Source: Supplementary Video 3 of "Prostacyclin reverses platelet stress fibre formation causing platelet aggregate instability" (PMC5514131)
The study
The authors let human platelets adhere to fibrinogen, then add prostacyclin (PGI2), a natural platelet inhibitor that acts through cAMP and protein kinase A, and test what it does to platelets that are already activated.

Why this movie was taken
It is the PGI2 condition of the flow experiment; a companion movie shows perfusion with buffer alone. Whole blood stained with the fluorescent dye DiOC6 (10 µM) was first flowed for 2 min at 1000 s⁻¹ through a chamber coated with fibrinogen (300 µg/ml), so that thrombi formed. Tyrode's buffer with 100 nM PGI2 was then perfused over them at the same shear rate. One greyscale panel; bright signal is DiOC6 in the stained blood cells. The perfusion is stated to last 10 min at 37 °C, but the printed clock runs from 0 to about 1 min 59 s (464 frames), so how the clock relates to the whole perfusion is unsure. Scale and flow direction are not given.

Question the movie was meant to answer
What happens, if anything, to preformed platelet thrombi on fibrinogen while PGI2 is perfused over them at arterial shear?

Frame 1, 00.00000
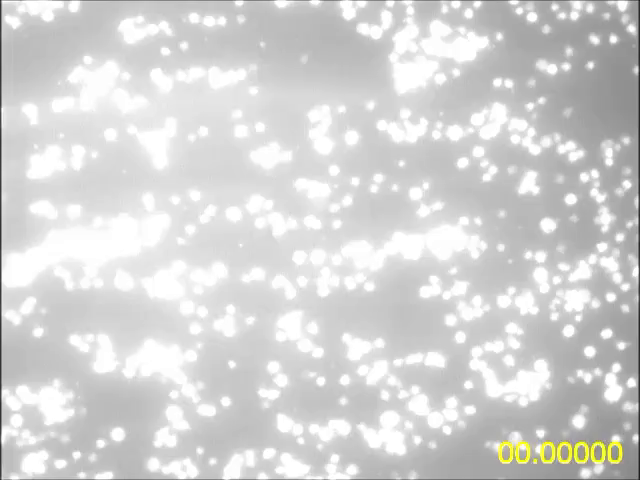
Human platelets have built thrombi on immobilised fibrinogen, and the experiment asks whether those thrombi hold once an inhibitor arrives. Platelets grip fibrinogen through integrin αIIbβ3. From other work, this engagement signals inward through Src-family kinases, Syk and PLCγ2, raising calcium, driving actin-based spreading and releasing ADP and thromboxane. These mediators activate integrins on arriving platelets, which fibrinogen then bridges into aggregates. Endothelial PGI2 normally restrains this: its IP receptor raises cAMP through Gs and adenylyl cyclase, and PKA dampens calcium, Rap1b, RhoA and actin signalling. Blocking new activation is well established; whether PGI2 can loosen contacts already formed under shear is the question here.

At clock zero the surface carries a mixed population. Single platelets and small clusters lie among large, merged thrombi, several elongated along a shared axis that is probably the flow direction, as expected when platelets add on along the stream. Bare surface remains between them, so coverage is incomplete. DiOC6 also stains leukocytes, so some larger round bodies may not be platelets. The thrombi are saturated, so their brightness cannot report height or packing; outline and cell loss will be more informative. One frame cannot show whether PGI2 has reached the cells.

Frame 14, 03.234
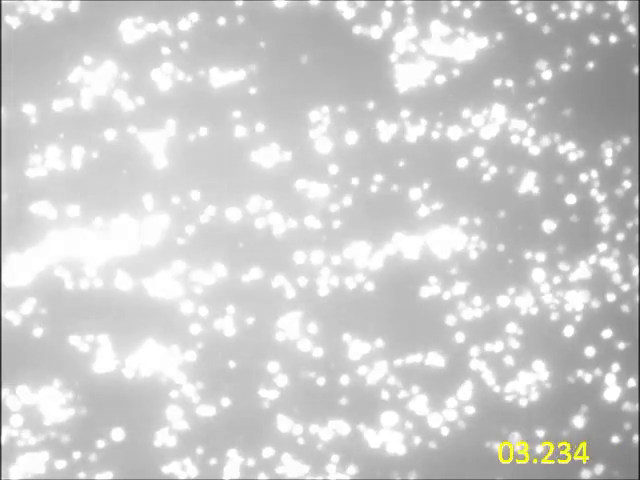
Shear is already pulling pieces off the thrombi within three clock seconds, while the large masses stay anchored. In a small cluster near the left edge, a fragment is drawn out along the thrombi's shared axis between 0.9 and 1.2 s, is free of its parent by 1.4 s and has left by 2.2 s: an embolus caught in the act. The hooked thrombus at lower right loses the outer part of its arm between 0.5 and 0.9 s, exposing a chain of single platelets; the piece slides left and lodges against the next cluster. In the chain near the upper left, another piece slides the same way and joins its neighbour. All three move right to left, so flow probably runs that way.

Loss in abrupt pieces suggests shear is breaking platelet–platelet contacts, probably fibrinogen bridges, before it breaks αIIbβ3 anchorage to the surface. Re-lodging downstream means some fragments can still adhere. Rising cAMP could be weakening these bonds, but flow alone could also shed loosely built pieces, and drug arrival is unmarked. The haze over bare surface fades only slightly meanwhile, too little to explain whole bodies changing place.

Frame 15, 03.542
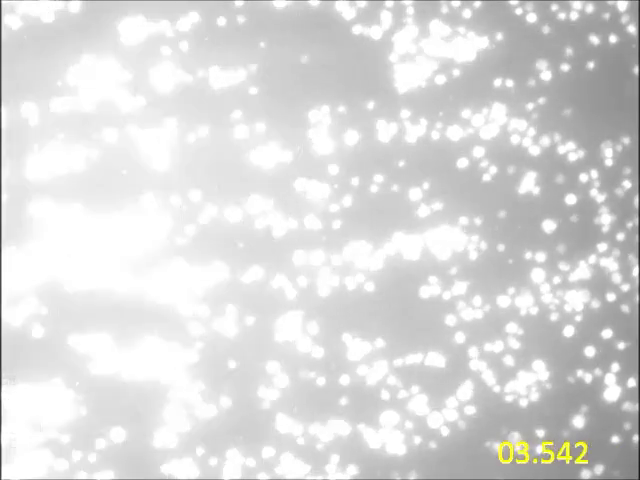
The thrombi have not grown in this 0.3 s. The left-hand masses seem to swell and merge, but the bare surface between them brightens too and the effect fades toward the right, where single platelets and clusters keep their positions and outlines. Platelet recruitment would add cells at particular thrombus edges rather than enlarge many separate thrombi at once, and spreading or contraction takes longer than a fraction of a second.

More likely, extra DiOC6 light is spilling across the saturated thrombi from a pocket of stained blood or a detached aggregate passing out of focus. The added light lies in stripes along the flow axis, strongest on the left, which a uniform change in illumination would not produce. No detaching body is visible in this step, so it cannot be counted as embolisation or as a PGI2 effect.

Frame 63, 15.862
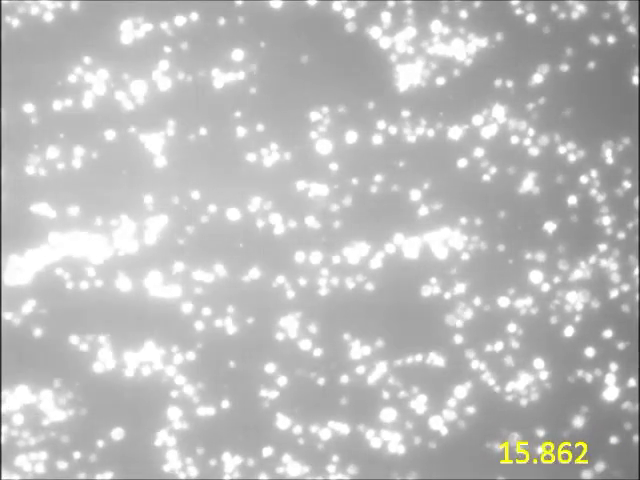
Cells and small pieces keep arriving, slipping downstream and letting go, while the large thrombi hold their grip on fibrinogen. A round body lands by the upper-left chain at 3.7 s, slips a short way left near 6 s and then stays. Another joins the left margin of the upper-right thrombus near 7.4 s. A larger one enters the bare surface at 12.1 s, slides several cell widths left and lodges against the compact upper-left cluster by about 13 s. Two bodies that had landed early in the perfusion, beside clusters on the right side, are gone by about 7 s, and a few platelets in other small clusters shift against their neighbours. Such short-lived tethers suggest few αIIbβ3 bonds each; the larger bodies may be leukocytes or aggregates shed upstream.

The long left-hand thrombus narrows and begins to resolve at one end into rounded units, but the bare surface and isolated platelets dim with it, so overlying cells cannot be shown to have left. Ligand-bound αIIbβ3 linked to actin probably anchors the core against this shear. If cAMP is rising, it has not released that anchorage, and flow alone could move the weakly held bodies.

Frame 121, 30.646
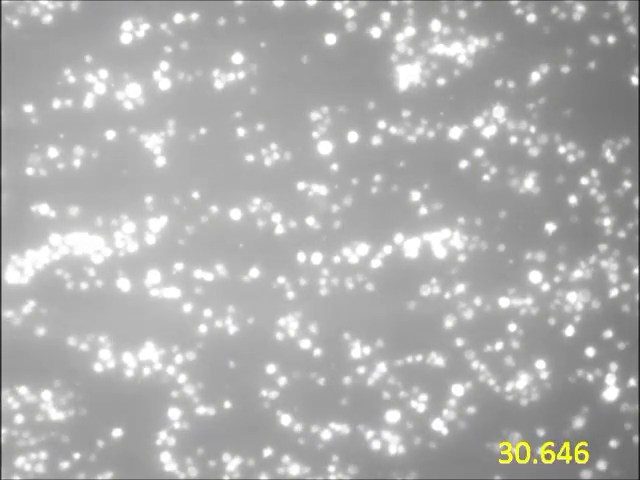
The large thrombi still hold to fibrinogen, but weakly held cells keep slipping downstream. At the left margin of the upper-right thrombus, a bright body that joined it earlier lets go at about 17.1 s, slides left in steps over about four cell widths and re-arrests by 18.7 s on the bare surface; the dense core behind it is unmoved. Two other bodies prove to be brief tethers: one beside a cluster right of the upper centre holds from about 16.3 to 19.7 s, and one below the long left-hand thrombus from about 19.2 to 23 s. Near 23 to 25 s, a pale, probably single platelet is drawn out of a small group below the thrombus right of centre and begins to creep left, so this cell leaves an established cluster.

Stepwise slip and re-arrest fits bonds breaking and re-forming under drag, too few to hold the cell still. PKA-lowered integrin activity would favour this, but is not measured.

The long left-hand thrombus resolves into rounded units with its overall outline kept. Fading DiOC6 signal and reduced glare would unmask packed cells in the same way, so this is not proof of loosening.

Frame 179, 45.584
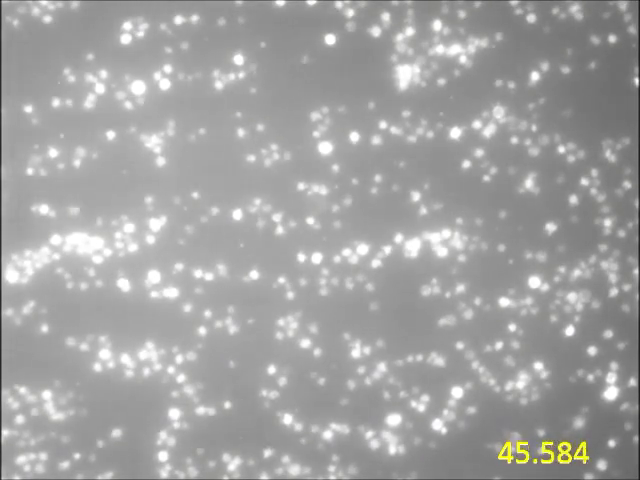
The large thrombi remain anchored to fibrinogen, while cells with weaker attachments tether, slip or let go. Beside a large round cell near the upper centre, a smaller body tethers from about 32.6 s, slips downstream around that cell's flank from about 38 s and is gone by 40.0 s, never becoming firmly adherent. Below the long thrombus right of centre, the pale, probably single platelet already creeping left slides a further few cell widths after 32.6 s and re-arrests by about 36 s. A nearby small group also becomes drawn out toward the same side, as expected under drag from right to left. Such slipping suggests that few αIIbβ3 bonds carry the load; lowered integrin activity under PKA is possible but unproven.

The main thrombi resolve further into rounded units, yet scattered platelets dim too, so declining DiOC6 signal is the simpler explanation. A large round cell on the right side shifts across the stream and another in the upper-left cluster edges upstream, while most others stay put. Movement across and against the flow is unlike passive drift and supports leukocyte crawling.

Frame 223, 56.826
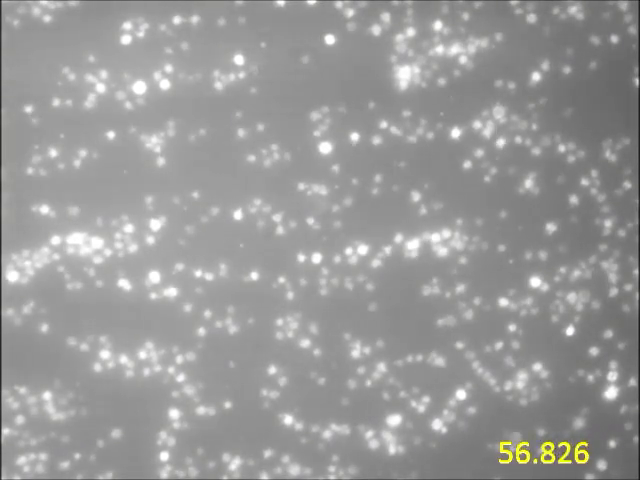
The platelet thrombi remain firmly anchored to fibrinogen, with no clear disaggregation over these 11 clock seconds. In the long left-hand thrombus and the branching cluster below it, most platelets keep their places and neighbours; only a few cells elsewhere shift slightly, and modest dimming extends to the bare surface, so it does not indicate cell loss. The remaining αIIbβ3 contacts therefore withstand this shear. If PGI2 has arrived, cAMP has probably risen by now, but PKA may limit new integrin activation more readily than it releases integrins already bound to ligand and actin.

Capture has not stopped: at the end of the interval, between 56.5 and 56.8 s, a bright round cell or compact aggregate lands on bare surface at the lower edge of the cluster right of the upper centre. It could be a leukocyte from residual blood or a fragment shed upstream.

One large round cell in the lower right, probably a leukocyte, stays put until about 51 s, then edges rightward while adjacent platelets stay fixed. This is against the right-to-left stream and fits crawling better than passive drag.

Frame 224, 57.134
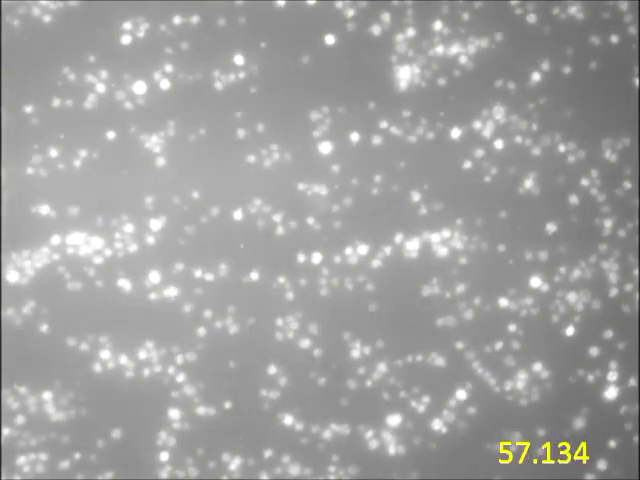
The platelet thrombi did not change over this 0.3 s. In the long left-hand thrombus and the small clusters above it, each platelet keeps its place and neighbours, so the αIIbβ3 contacts holding them to fibrinogen, and the bridges between platelets, show no visible failure.

What changes is the bare surface between them, which brightens in a broad band running along the thrombi's shared axis, strongest on the left. No cells have been added there, and platelet spreading or recruitment would not lighten empty fibrinogen so quickly. As in the similar episode near 3.5 s, the light probably comes from DiOC6-stained material above the focal plane; a cell or aggregate carried fast by the flow would smear along the stream during one exposure. It could be residual blood or a fragment shed elsewhere, and an illumination fluctuation is not excluded, so this is not evidence of embolisation or of PGI2 acting.

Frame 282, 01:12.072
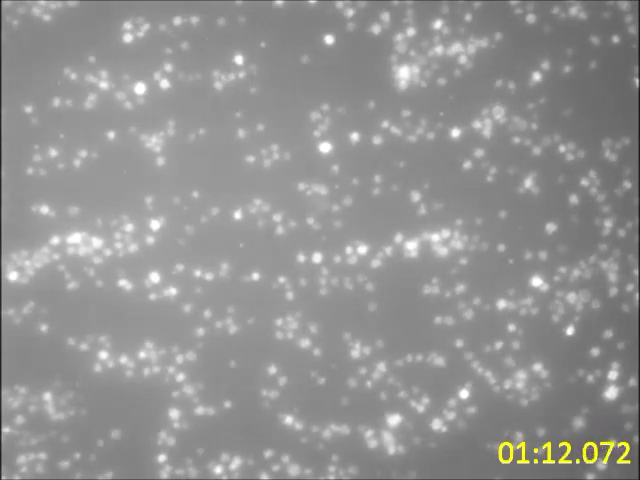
The platelet thrombi still hold their positions on fibrinogen, and the one clear event is a failed capture. The bright round cell or compact aggregate that had just landed at the lower edge of the cluster right of the upper centre stays almost still until about 59.5 s and is gone by 59.8 s, after a hold of roughly 3 s. The dimmer platelets beside it stay. Abrupt release of so recent an arrival fits one weak attachment that never matured, rather than shedding from an established thrombus. Its size and roundness suggest a leukocyte as readily as platelets, so it says little about αIIbβ3 or PGI2.

In the long left-hand thrombus, the same platelets keep their neighbours throughout, so its dimming, shared with scattered cells and bare surface, probably reflects DiOC6 bleaching or dye loss plus clearing haze. Another streamwise band of light crosses the upper left at 1:04.5 and fades by 1:07, supporting stained material carried past above focus. If cAMP is raised, it has not visibly dismantled the established contacts.

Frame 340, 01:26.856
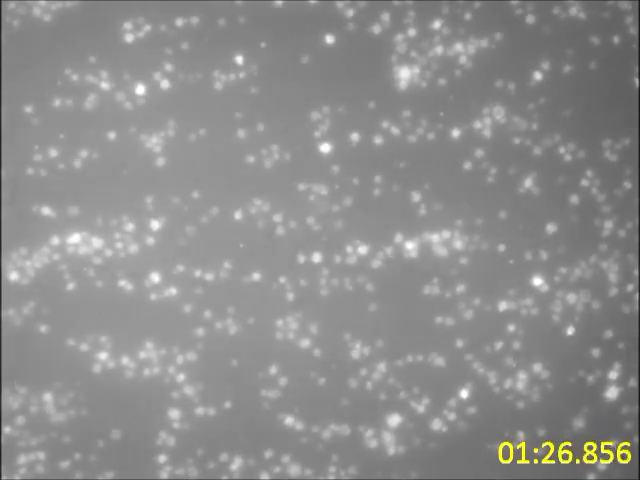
The established thrombi are essentially static over these 15 clock seconds: in the long left-hand thrombus and the thrombus right of centre, platelets keep their places, and both elongated thrombi keep their outlines. The platelets that remain are probably those with enough αIIbβ3–fibrinogen bonds to share the drag.

A newcomer fails to hold. A bright body lands just upstream of the branching cluster at about 1:19.8, slips left, and reaches the cluster at 1:21, where it clings and shifts until it is gone by about 1:23. The cluster's own platelets stay. It tethered to bare surface and then to adherent platelets, but neither contact became firm, as expected if few integrins were engaged; whether PGI2 kept them from activating is not shown.

Stability does not show that the adherent platelets ignore PGI2. From other work, PKA can be phosphorylating VASP and restraining Rap1b and RhoA without any visible change in position, while phosphodiesterases limit the cAMP rise and PGI2 itself hydrolyses within minutes at physiological pH. Shape and spreading, where a cytoskeletal effect might show, are hidden by the blurred DiOC6 signal. Streamwise light at 1:22 and 1:23 again fits stained material passing above focus. Slight further dimming is shared by scattered platelets.

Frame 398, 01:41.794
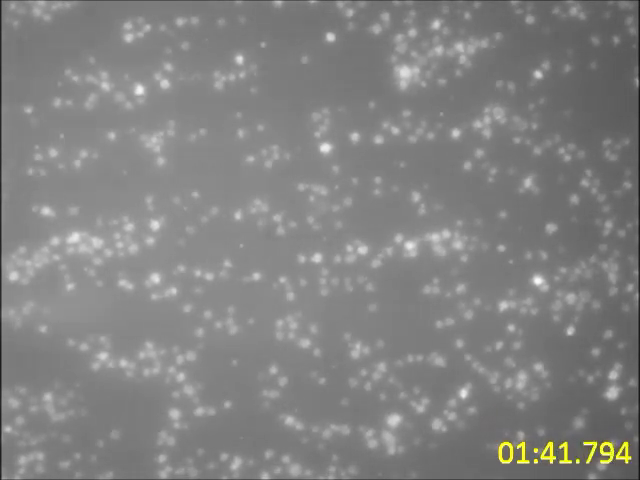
The platelet thrombi remain locked in place, with no convincing detachment or capture over these 15 seconds. In the long left-hand thrombus, the small clusters above it and the dense upper-right aggregate, the same platelets keep the same neighbours. Slight dimming is again shared with scattered cells and bare surface.

Much of what remains now resolves into platelets lying side by side, so many probably hold fibrinogen directly through αIIbβ3 rather than hanging on other platelets. Such anchorage should be harder to undo: many bonds share the drag, and bound integrins tied to actin need not open just because PKA suppresses new activation. Buried or stacked cells cannot be excluded in the brightest cores.

The large round cells barely shift, so leukocyte crawling is not evident here. Brief streamwise light, near the upper-right aggregate at 1:29 and below the left-hand thrombus now, adds no attached cell. Stability may mean that PGI2 does not dismantle these contacts or that it needs longer; only the buffer control could show a subtler effect.

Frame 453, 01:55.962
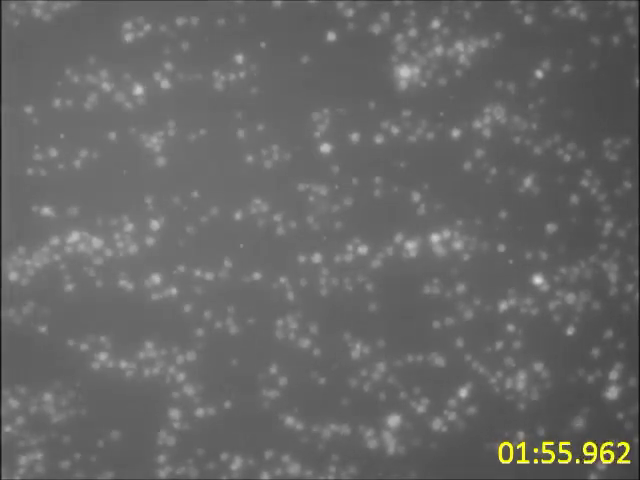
The platelet thrombi remain anchored to fibrinogen to the end of this interval. The long left-hand thrombus, the branching cluster below it and the upper-right aggregate keep the same platelets beside the same neighbours, so the surviving αIIbβ3 bonds still withstand the drag. A few bodies elsewhere shift by a fraction of a cell width, too little to count as shedding.

Light from the bare fibrinogen falls in steps after about 1:53, rebounds for less than a second near 1:55.2 and falls again, while platelet positions are unchanged. During the rebound the platelets themselves grow no brighter against their surroundings, which fits stained material or dye passing in the stream better than a change in illumination. Residual blood is therefore probably still clearing; if so, buffer exchange was slow, and how long these cells had seen the full PGI2 dose is uncertain.

Across the clock, pieces and single cells broke loose or slipped mostly in the first half-minute; later releases were mainly of newcomers that had just tethered, and no progressive breakup followed. PKA may be suppressing new activation without undoing established adhesion, and a later effect remains possible.

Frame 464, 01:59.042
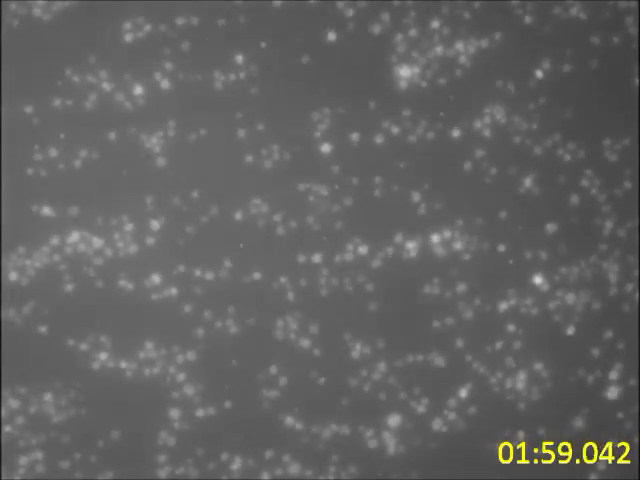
The platelet thrombi end the movie still fixed to fibrinogen, with no detachment or capture in these last three seconds. In the long left-hand thrombus and the branching cluster below it, every platelet that can be followed keeps its place and neighbours, so the remaining αIIbβ3 bonds still carry the drag.

Light over the bare fibrinogen rises until about 1:56.9 and then falls, and a streamwise band crosses the branching cluster near 1:58.3 and is gone by 1:59 without leaving a cell. Stained material is therefore probably still passing above focus, either residual blood or fragments shed upstream, so wash-out is not yet complete.

Within this clock, PGI2 has not visibly dismantled established adhesion. PKA may be active without releasing ligand-bound integrins, but the platelets' cAMP response is not measured here, and slower loosening could fall outside the recorded time.

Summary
Platelets in these thrombi grip fibrinogen through αIIbβ3, and fibrinogen bridges hold neighbours together, while flow pulls on both. From other work, PGI2 raises cAMP, and PKA then restrains calcium, Rap1b and RhoA signalling and with it actomyosin tension. None of these was measured here.

At clock 0 large merged thrombi lie among scattered platelets. In the first 1.5 s a fragment leaves a left-edge cluster as an embolus, and a piece of the lower-right hooked thrombus slides downstream and re-lodges. Until about 25 s, bodies slip right to left, re-arrest or let go; one slides about four cell widths from the upper-right thrombus between 17.1 and 18.7 s, and a pale platelet leaves a small group near 23 to 25 s. Later releases are mainly of newcomers held for seconds (32.6 to 40.0 s, 56.8 to 59.5 s and 1:19.8 to 1:23). The masses resolve into separable platelets as the whole field dims, and from about 57 s to 1:59 nearly all attached platelets keep their positions and neighbours.

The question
While PGI2 is perfused, the thrombi do not grow; weakly held pieces and cells are shed or slip, mostly early (00.00000 to 30.646), above an adherent layer that persists (56.826, 01:26.856, 01:59.042). The buffer movie gives a comparison. There the masses fade into resolvable platelets at a similar rate, so that change alone is not evidence of disaggregation. Movement differs: compared from equal saturation, about 12% of trackable bodies shift visibly in 15 s with PGI2 (15 to 30 s) against about 3% in buffer, and no thrombus fragment was found breaking away in buffer, only a few newcomers slipping or letting go. Loss of surface-bound bodies after 30 s is alike, about 9% in each, partly from fading. PGI2 may therefore loosen weak contacts without undoing anchorage. One movie of each kind, with different thrombi and unknown drug arrival, cannot prove this; the PGI2 clip also starts brighter and may begin sooner after the switch. Saturation hides height loss, and if the clock covers only part of 10 min, later loss was missed.

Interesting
Fragments and cells slip in steps and re-arrest downstream rather than simply vanishing. Bonds may be breaking and re-forming, with too few integrins to hold the load. I am confident of the slipping, less of the cause; tracking with and without PGI2 and a PKA inhibitor, in repeated runs with the switch marked, would test it.

Surface-bound platelets outlast pieces hanging on neighbours. Bonds to immobilised fibrinogen may be harder for shear or PGI2 to undo than platelet–platelet bridges. In related work on collagen, nitric oxide perfused over formed thrombi lowered their height by about 30% without changing surface area (PMC5813033), which fits loss from the top. Unsaturated confocal stacks would measure loss by layer here.

Large round cells, probably leukocytes, land during perfusion (one near 3.7 s, a larger one between 12 and 13 s), and a few shift across or against the flow, as crawling cells would. CD45 labelling and Mac-1 or P-selectin blockade would test this. Brief streamwise bands also cross bare surface, but buffer shows them too, so they are more likely residual blood than emboli caused by PGI2.

